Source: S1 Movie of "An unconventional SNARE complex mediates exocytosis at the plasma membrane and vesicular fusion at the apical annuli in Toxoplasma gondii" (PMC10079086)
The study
The authors tag SNARE proteins (which drive vesicle fusion) of this intracellular parasite with an auxin-inducible degron, so that adding auxin (IAA) degrades the protein, and test what the SNAREs do in parasite growth and vesicle traffic.

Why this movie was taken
It is the washout half of a pair of live recordings. Intracellular 12HA-AID*-TgStx21 parasites stably expressing FKBP-EGFP-TgRab11A (green, the small GTPase Rab11A, which marks vesicles) were kept in IAA for 24 h to deplete TgStx21. IAA was then washed out and the cells cultured for 1 h before imaging. The companion movie was imaged with IAA still present. One panel; 12 frames. The blue channel is not explained in the caption (the paper uses the DNA stain DAPI in fixed samples), nor is the red box. The stated imaging speed is 0.2 fps, but it is unclear whether this means acquisition or playback; no clock or scale bar is seen in the first and last frames.

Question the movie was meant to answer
Does the distribution of the Rab11A signal in the parasites change over time after IAA is removed, and if so where and how?

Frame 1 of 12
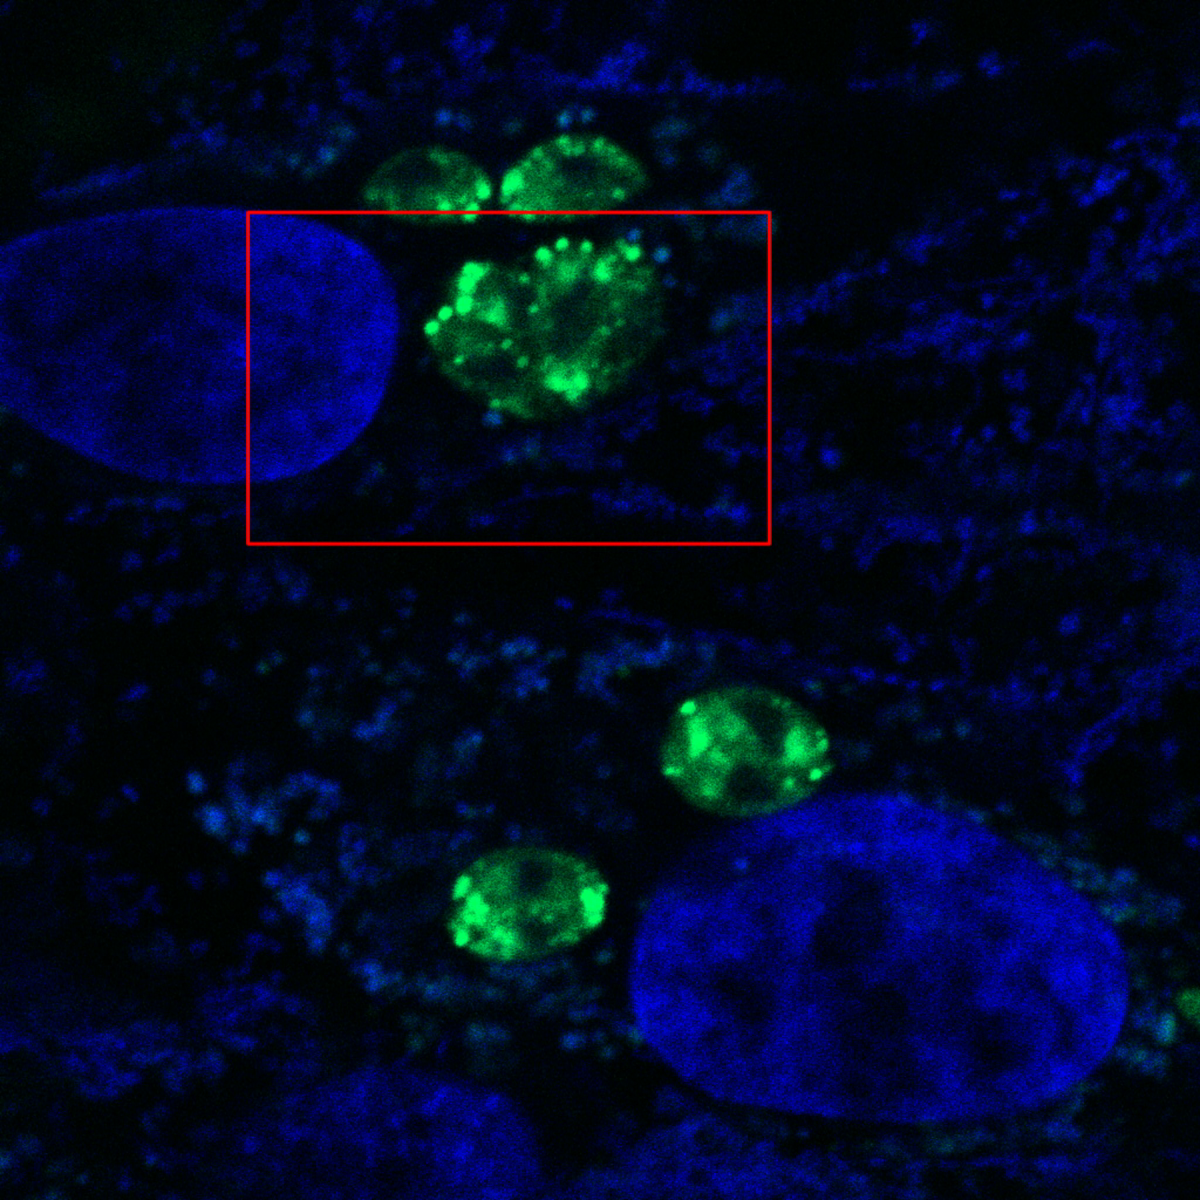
Toxoplasma parasites are growing inside vacuoles within host cells, whose large nuclei and scattered cytoplasmic structures carry the unexplained second signal, probably a DNA dye plus mitochondrial or other background. In other work, Rab11A rides on motile vesicles and supports delivery of membrane and dense granule cargo to the parasite surface, as well as daughter-cell formation. Fusion of a vesicle with its target needs matching SNAREs to zip together, and TgStx21 is one candidate for such a step. Auxin drove its degradation for 24 h. One hour after washout, newly made TgStx21 is presumably accumulating, though nothing here reports its level. The experiment asks whether Rab11A compartments then redistribute.

At this starting point, the parasites hold much of their Rab11A in bright puncta and larger clumps over a weaker, diffuse cytoplasmic pool. Many puncta line the parasite edge, beaded along the boxed parasites, while the two lower vacuoles hold big clusters toward opposite ends. Dark areas that exclude Rab11A could be nuclei or other organelles. This pattern would fit vesicles reaching the periphery but fusing poorly, yet one optical section cannot separate stalled vesicles from normal traffic or overexpression of the tagged GTPase. Later frames must show whether these clusters move, disperse or persist.

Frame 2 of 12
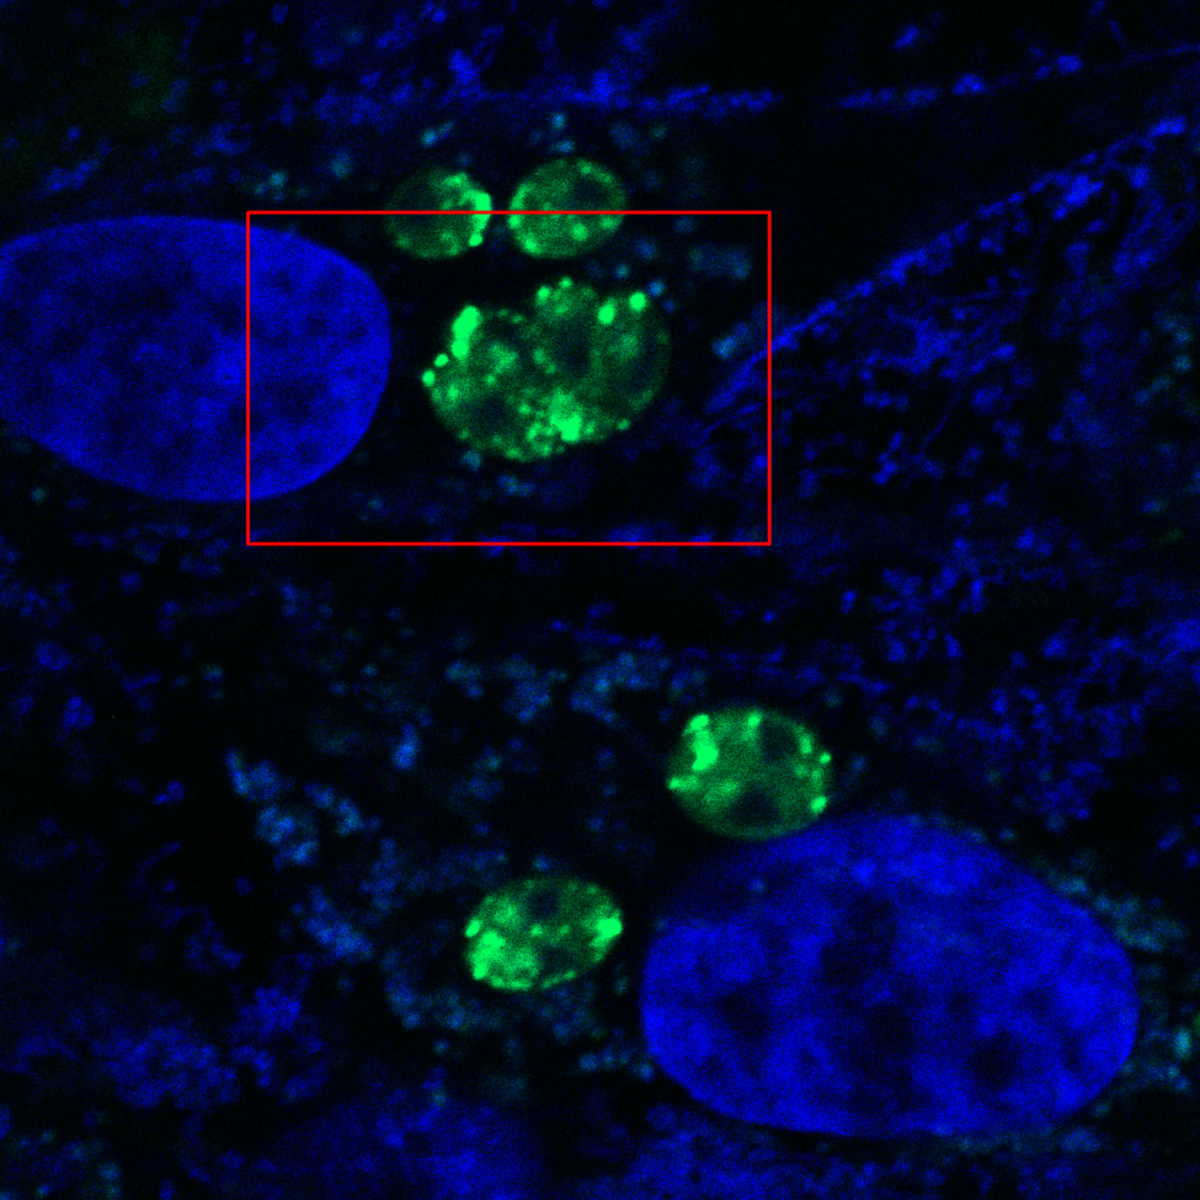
The parasites keep most of their Rab11A in peripheral compartments, while some compartments rearrange. In the boxed vacuole, the clump and two puncta on the edge facing the host nucleus stay in the same arrangement, so they are probably docked or tethered there. At the opposite edge, the single large cluster now sits among many small puncta, which could mean that it is breaking up, that new vesicles are arriving, or that a different depth is in view. The upper pair also rearranges without losing its compartments: one parasite concentrates Rab11A in a thick cap on the side facing its neighbour, and the other has a less even rim but still holds beads along its facing side and around its edge. Because both now have rounder outlines, rotation or focus could explain this.

The host's structures have reorganised extensively, suggesting that minutes or more, rather than five seconds, separate these frames. Over such a gap individual vesicles cannot be tracked, and no consistent dispersal attributable to returning TgStx21 is visible yet.

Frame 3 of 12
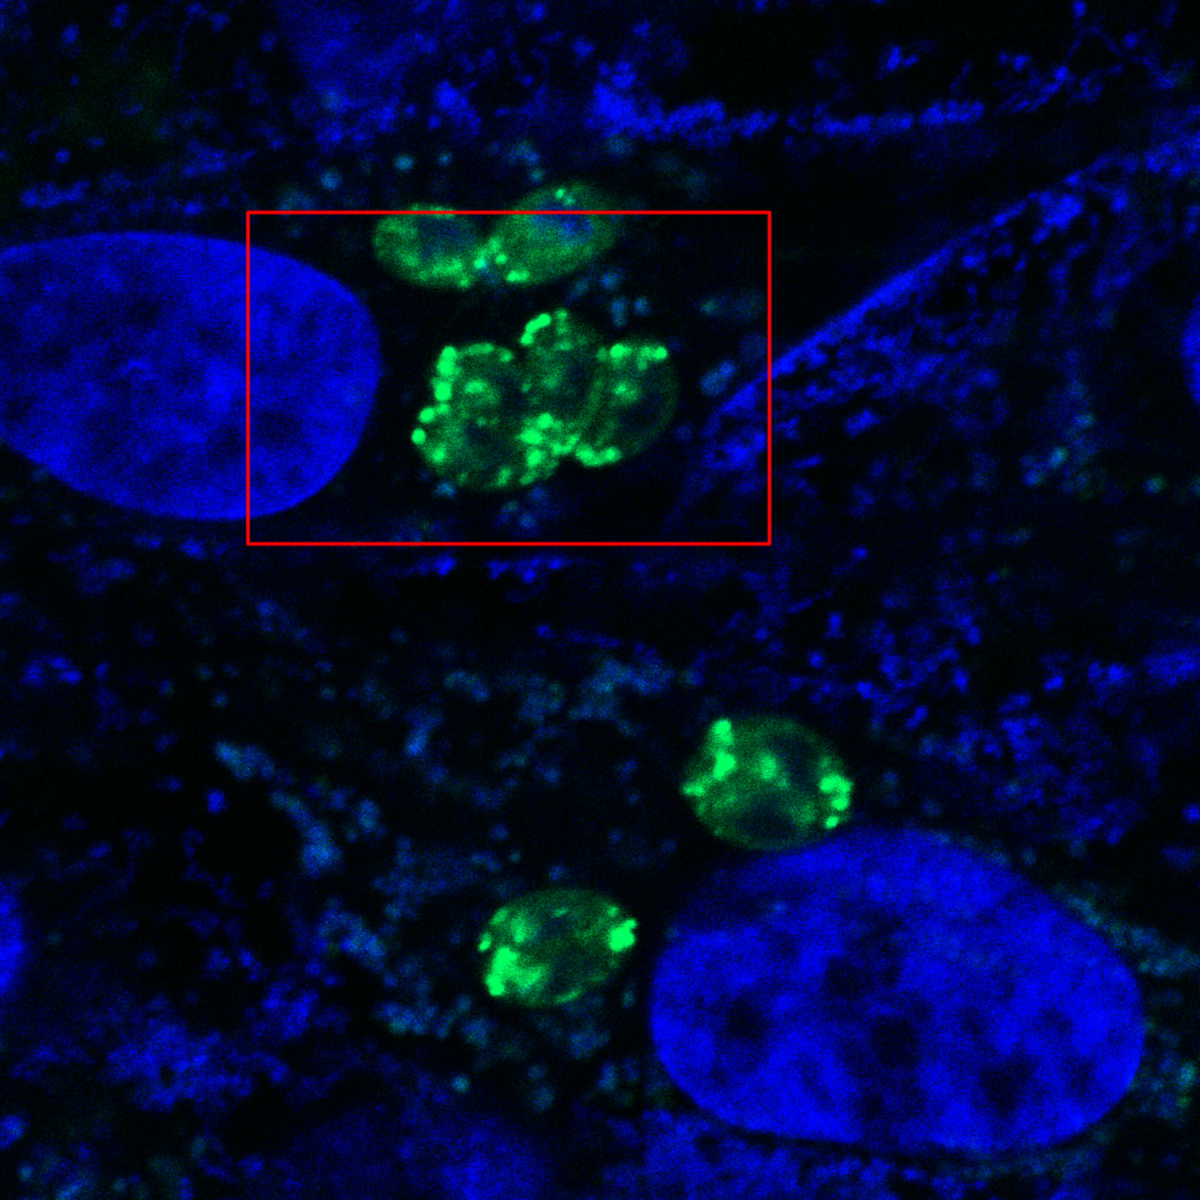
The upper pair begins to lose its Rab11A compartments, while the other parasites keep theirs. The thick cap and rim beads seen in frame 2 are mostly gone from both upper parasites, leaving puncta gathered where the two now touch, and the share of Rab11A in bright compartments falls from about 31% to 19% without a fall in the total. The label has therefore moved into the cytoplasm rather than bleached, although a changed section could add to the effect. Dye signal also appears in the Rab11A-poor areas of this pair, first and most clearly in one parasite, supporting the idea that those areas are nuclei.

The boxed vacuole does the opposite and shows its edge pattern more clearly. It has at least three lobes, probably separate parasites. Rab11A lines the lobe facing the host nucleus as a nearly continuous chain, caps the free ends of the others and gathers where the lobes meet. The persistence of that chain over three frames favours vesicles tethered at or just beneath the membrane, though repeated delivery to the same sites would look similar. The lower vacuoles keep clusters at opposite ends, so any recovery is confined to the upper pair.

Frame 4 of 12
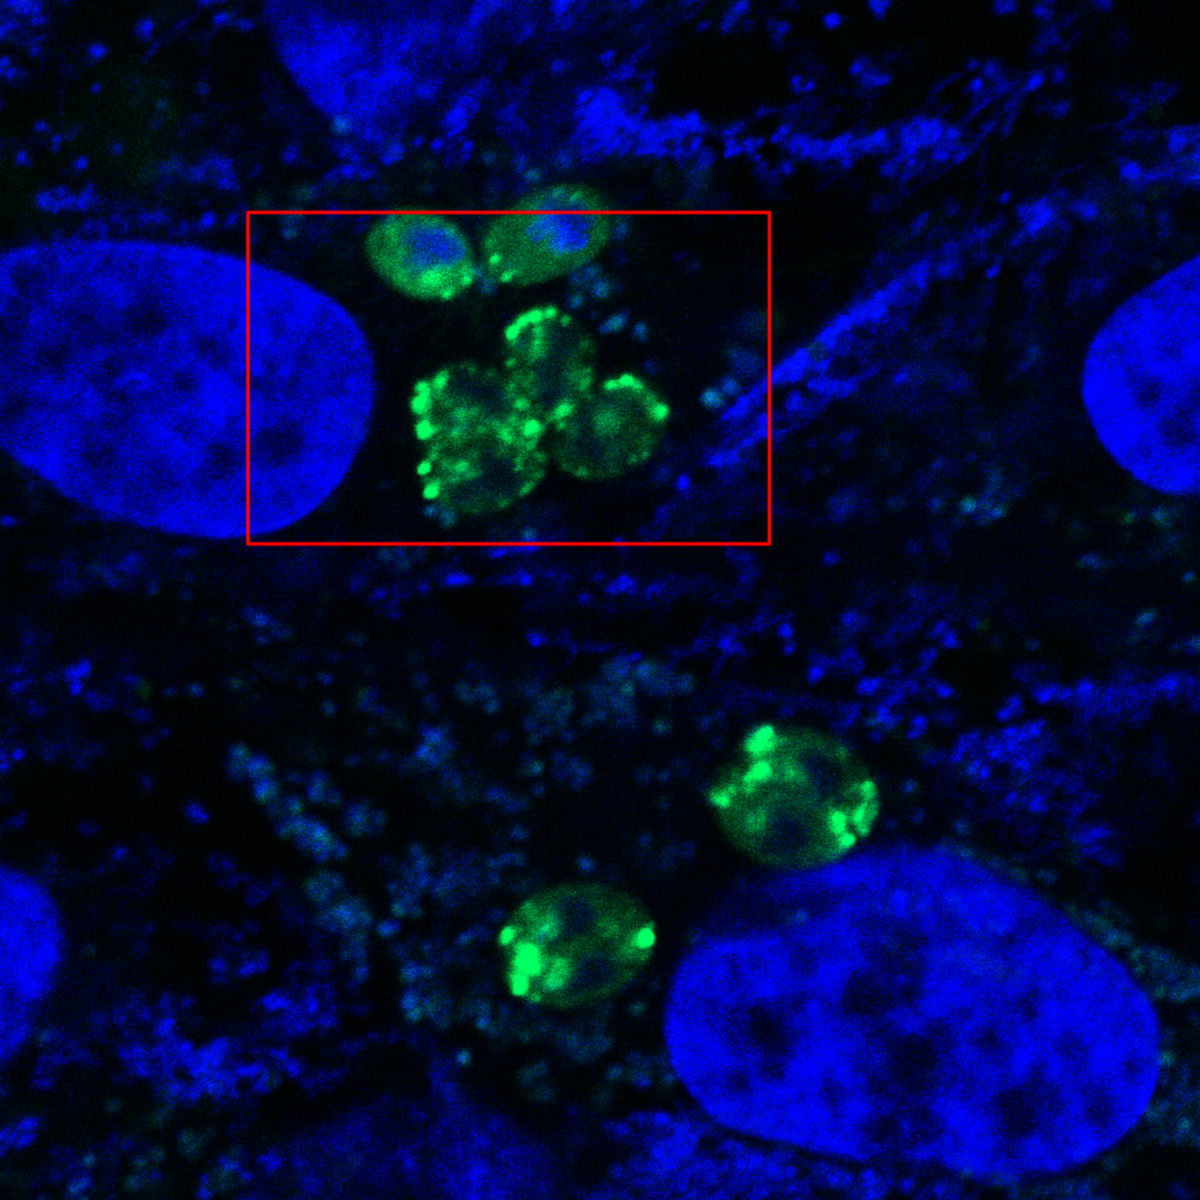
The upper pair has gone over to mostly diffuse Rab11A, with a few puncta left near the facing ends, and its nuclei now stand out in the second signal. Nuclear dye there has roughly doubled since frame 3, whereas the boxed vacuole close by shows no rise and the host nuclei brighten only slightly. Dye uptake and loss of compartments thus occur together in these two parasites. Release of Rab11A into the cytosol is likely, either because vesicles have fused or because parasites that admit more dye are stressed. A different section is still possible for this pair, but it would not be a general focal shift. The two have separated, so their earlier contact may have been overlap.

The parasites in the boxed rosette keep Rab11A at their outer ends but hold less of it where they meet. The lobes have spread into a clover shape. Caps persist on the free ends of two of them, and the chain facing the host nucleus has resolved into separate beads. The large lobe contains two Rab11A-poor areas, so it may be two parasites, making a rosette of four. Its central clusters have shrunk to a few puncta. The lower vacuoles keep large clusters at opposite ends, so the response is not general.

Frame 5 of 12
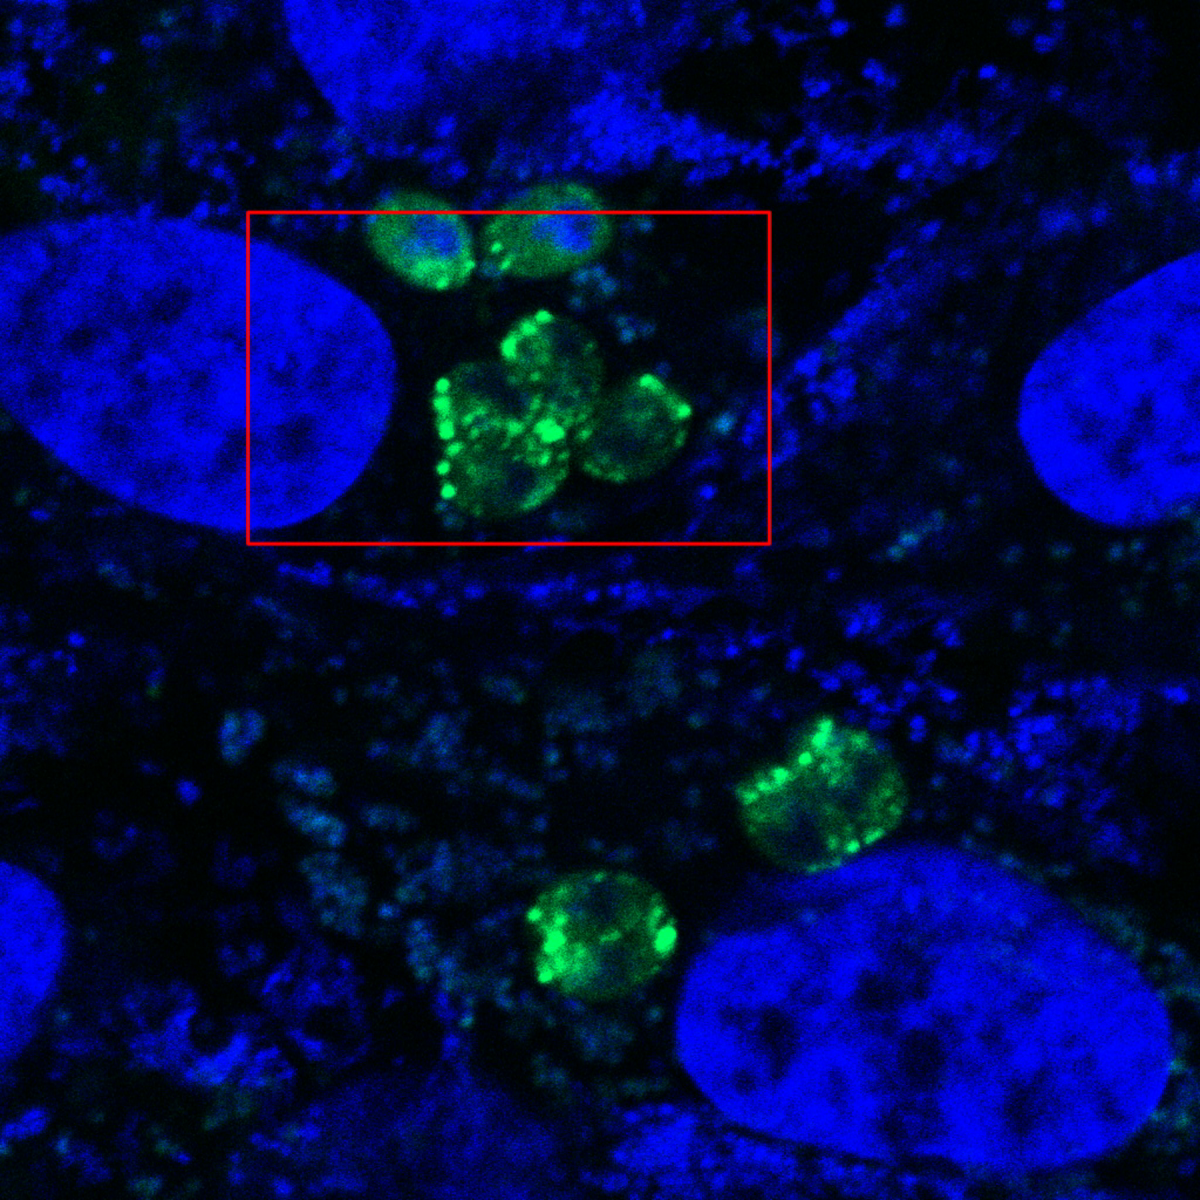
The lower vacuole beside the host nucleus has rearranged its Rab11A most: the large clumps on one side now form a beaded row along a straighter edge, and those opposite have shrunk to small puncta. The clumps may have separated into smaller compartments that remain at the parasite surface, which could be an early step in recovery. However, the vacuole also changed outline, so rotation or a shift in depth could produce the same picture. Its neighbour has become rounder but keeps bright clusters at both ends, so the response is not uniform.

In the boxed rosette, the beaded chain facing the host nucleus and the outer caps persist while the parasites move, supporting stable surface tethering. A bright cluster is again present where the lobes meet, so the central loss in frame 4 was not lasting dispersal. The upper pair remains mostly diffuse, with one parasite's puncta less distinct. Rab11A is being reorganised locally, without clear release from the periphery.

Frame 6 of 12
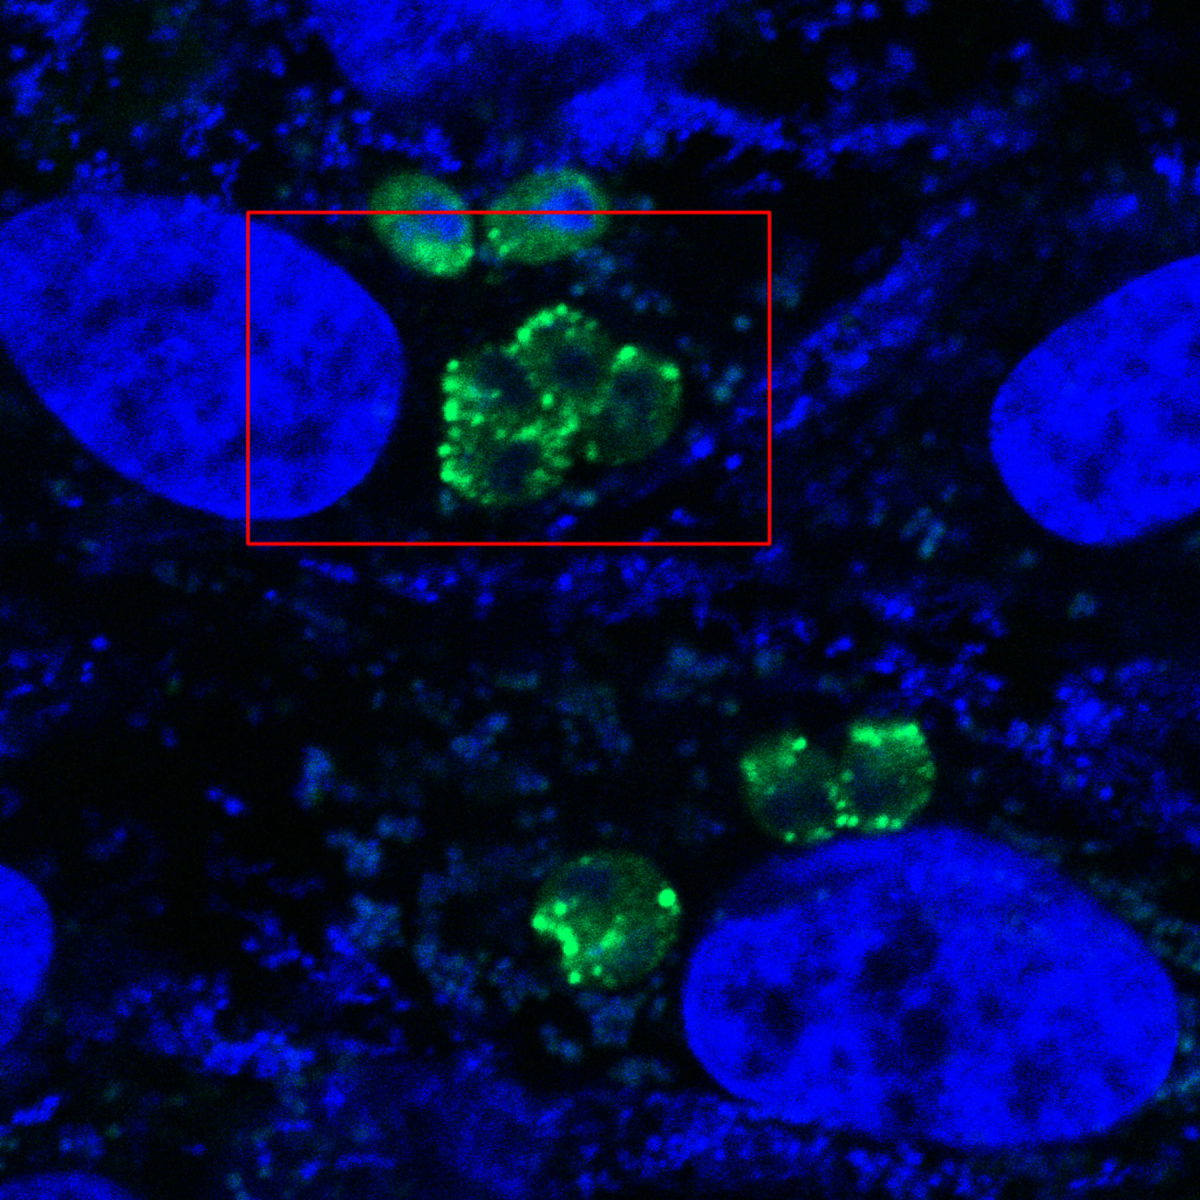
The lower vacuole beside the host nucleus now resolves into two parasites, each with its own Rab11A-poor area, probably a nucleus. Each carries Rab11A at the end away from the host nucleus, with puncta along their contact and near the host nucleus. The beaded edge in frame 5 therefore probably spanned two parasites, which weakens my reading of it as clumps breaking up. Two dark areas were already present then, so sisters may have moved apart or finished dividing. In other work Rab11A is needed for that final step, but a shift in depth could also reveal the cleft.

The boxed rosette now shows four lobes with dark centres, supporting four parasites. Its large central cluster has given way to many small puncta, while the beaded edges persist. The remaining lower vacuole has become notched beside its main cluster and keeps a bright spot opposite. The upper pair is little changed. Rab11A remains mostly at parasite surfaces and contacts, without general dispersal.

